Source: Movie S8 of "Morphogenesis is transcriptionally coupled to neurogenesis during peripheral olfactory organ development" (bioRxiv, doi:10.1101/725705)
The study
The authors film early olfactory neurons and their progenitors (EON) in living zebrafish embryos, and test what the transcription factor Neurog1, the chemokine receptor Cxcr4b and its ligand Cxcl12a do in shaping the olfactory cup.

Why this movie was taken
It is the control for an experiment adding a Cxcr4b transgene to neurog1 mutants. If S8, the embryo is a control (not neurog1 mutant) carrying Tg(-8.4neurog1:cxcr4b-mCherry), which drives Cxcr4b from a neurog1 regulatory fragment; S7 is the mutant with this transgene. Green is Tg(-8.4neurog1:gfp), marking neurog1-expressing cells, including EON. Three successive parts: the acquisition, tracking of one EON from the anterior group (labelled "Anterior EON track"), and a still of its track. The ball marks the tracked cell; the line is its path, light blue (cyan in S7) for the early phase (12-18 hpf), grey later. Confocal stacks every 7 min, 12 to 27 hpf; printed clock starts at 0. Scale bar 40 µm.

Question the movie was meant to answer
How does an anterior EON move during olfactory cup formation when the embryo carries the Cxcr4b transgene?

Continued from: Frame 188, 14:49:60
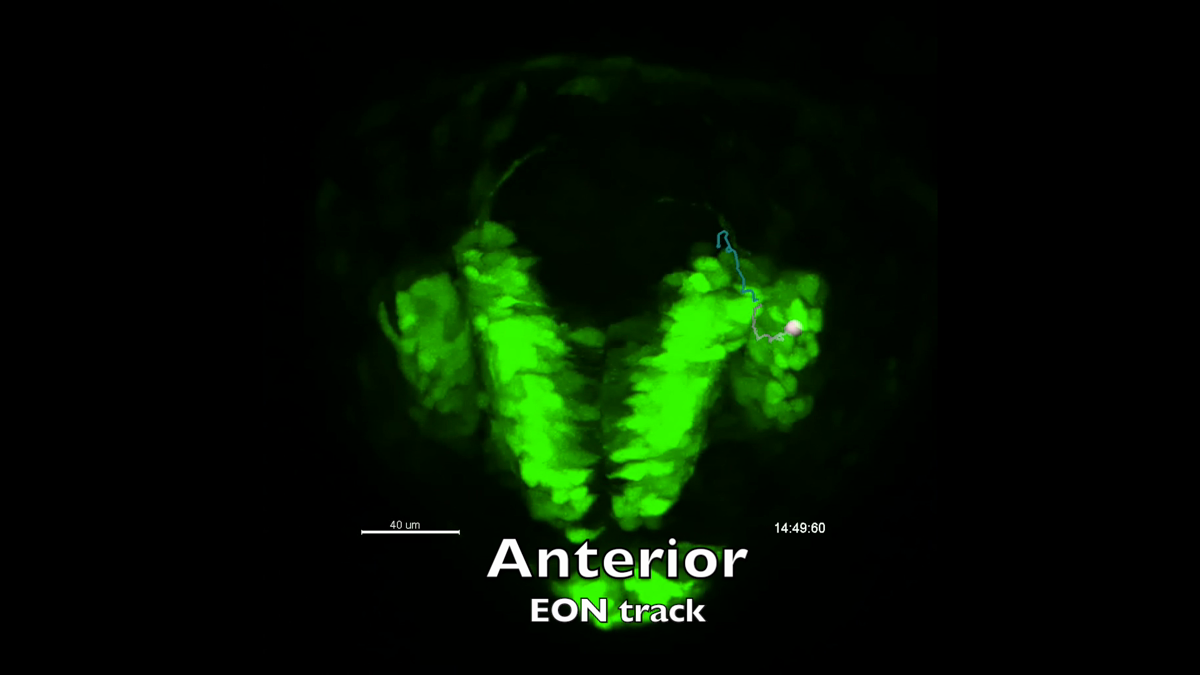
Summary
Early olfactory neurons and their progenitors (EON) gather from long bands beside the forebrain into two compact organs. At 0:00 (12 hpf) the bands span 100 µm or more. In one band the posterior cluster first moves about 13 µm anteriorly (by 1:52), partly with the brain; after that, most shortening comes from anterior ends moving posteriorly. The fields measure about 80–95 µm by 6:11 and 55–70 µm by 8:49. From about 6 h, EON elongate and become wedge-shaped, probably as an epithelium assembles. From about 8:40 both organs shift 4–5 µm laterally, and local rearrangement then dominates. No cup opening is resolved by 14:49.

Medially, presumed telencephalic cells switch on the neurog1 reporter and form dense ranks pointing toward the midline, consistent with neurogenesis. A separate posterior midline group, possibly the epiphysis, lights up from about 2 h. From about 13:19, thin paired fibres, probably axons, arch toward the midline.

In other work, Cxcl12a is expressed in the telencephalon from 12 hpf and Cxcr4b in EON [PMC10463262], and convergence is active while lateral movement is mainly passive [PMC5561127]. Neither receptor nor ligand is visible here.

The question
The anterior EON first slips about 5 µm anteriorly, travels roughly 28 µm posteriorly by 18 hpf, then gains about 15 µm more. Half of its lateral movement comes during this convergence; from about 8:41 it moves almost purely laterally and settles among its neighbours. Net displacement is about 45 µm in projection (34 µm posterior, 30 µm lateral) along a path of about 80 µm.

The movie answers the descriptive question clearly for this cell, but only partly for anterior EON generally. Frames 0:00, 4:36 and 14:19 and the track still at 14:49 show it. The "Control/Rescue" label and darker blue track, against "Rescue" and cyan in the companion movie, support the S8 control. The companion's tracked cell also moves posteriorly and laterally. Whether the Cxcr4b transgene is neutral, or rescues mutants, cannot be judged from single cells without matched tracks lacking it.

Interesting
1. From 8:41 to 10:44 the tracked EON moves about 7 µm laterally with the adjacent brain boundary, but its neighbours and the opposite organ move only 4–5 µm. Brain growth may push locally; squeezing by converging EON is an alternative. Confidence is moderate for partly shared movement, low for cause. Tracking brain, EON and skin nuclei together, then ablating either the telencephalon edge or converging EON, would test it.

2. Paired GFP-positive fibres start at about 13:19–13:53; one tip advances over 40 µm in 45 minutes, then retreats, and the tips end about 50 µm apart. They are probably forebrain commissural pioneers: in the study's cxcl12a mutant movie, EON stay in an anterior arch, yet similar fibres appear to run from the brain ends. A plain control has them too, so the transgene is not required. A separate branched tip in the organ-brain cleft from about 11:15 could be olfactory. Confidence is high that fibres exist, moderate to low on origin. Photoconverting either EON or brain cells, with acetylated tubulin staining, would identify their source.

3. Bright specks near the midline at 9:12 gather into a GFP-positive ring by 9:46, and similar rings later move up to about 20 µm. They may be debris from dying cells carried inside phagocytes. Confidence is low, since identity between frames is uncertain. Faster imaging with annexin V and microglia/macrophage reporters, plus caspase inhibition, would test this.

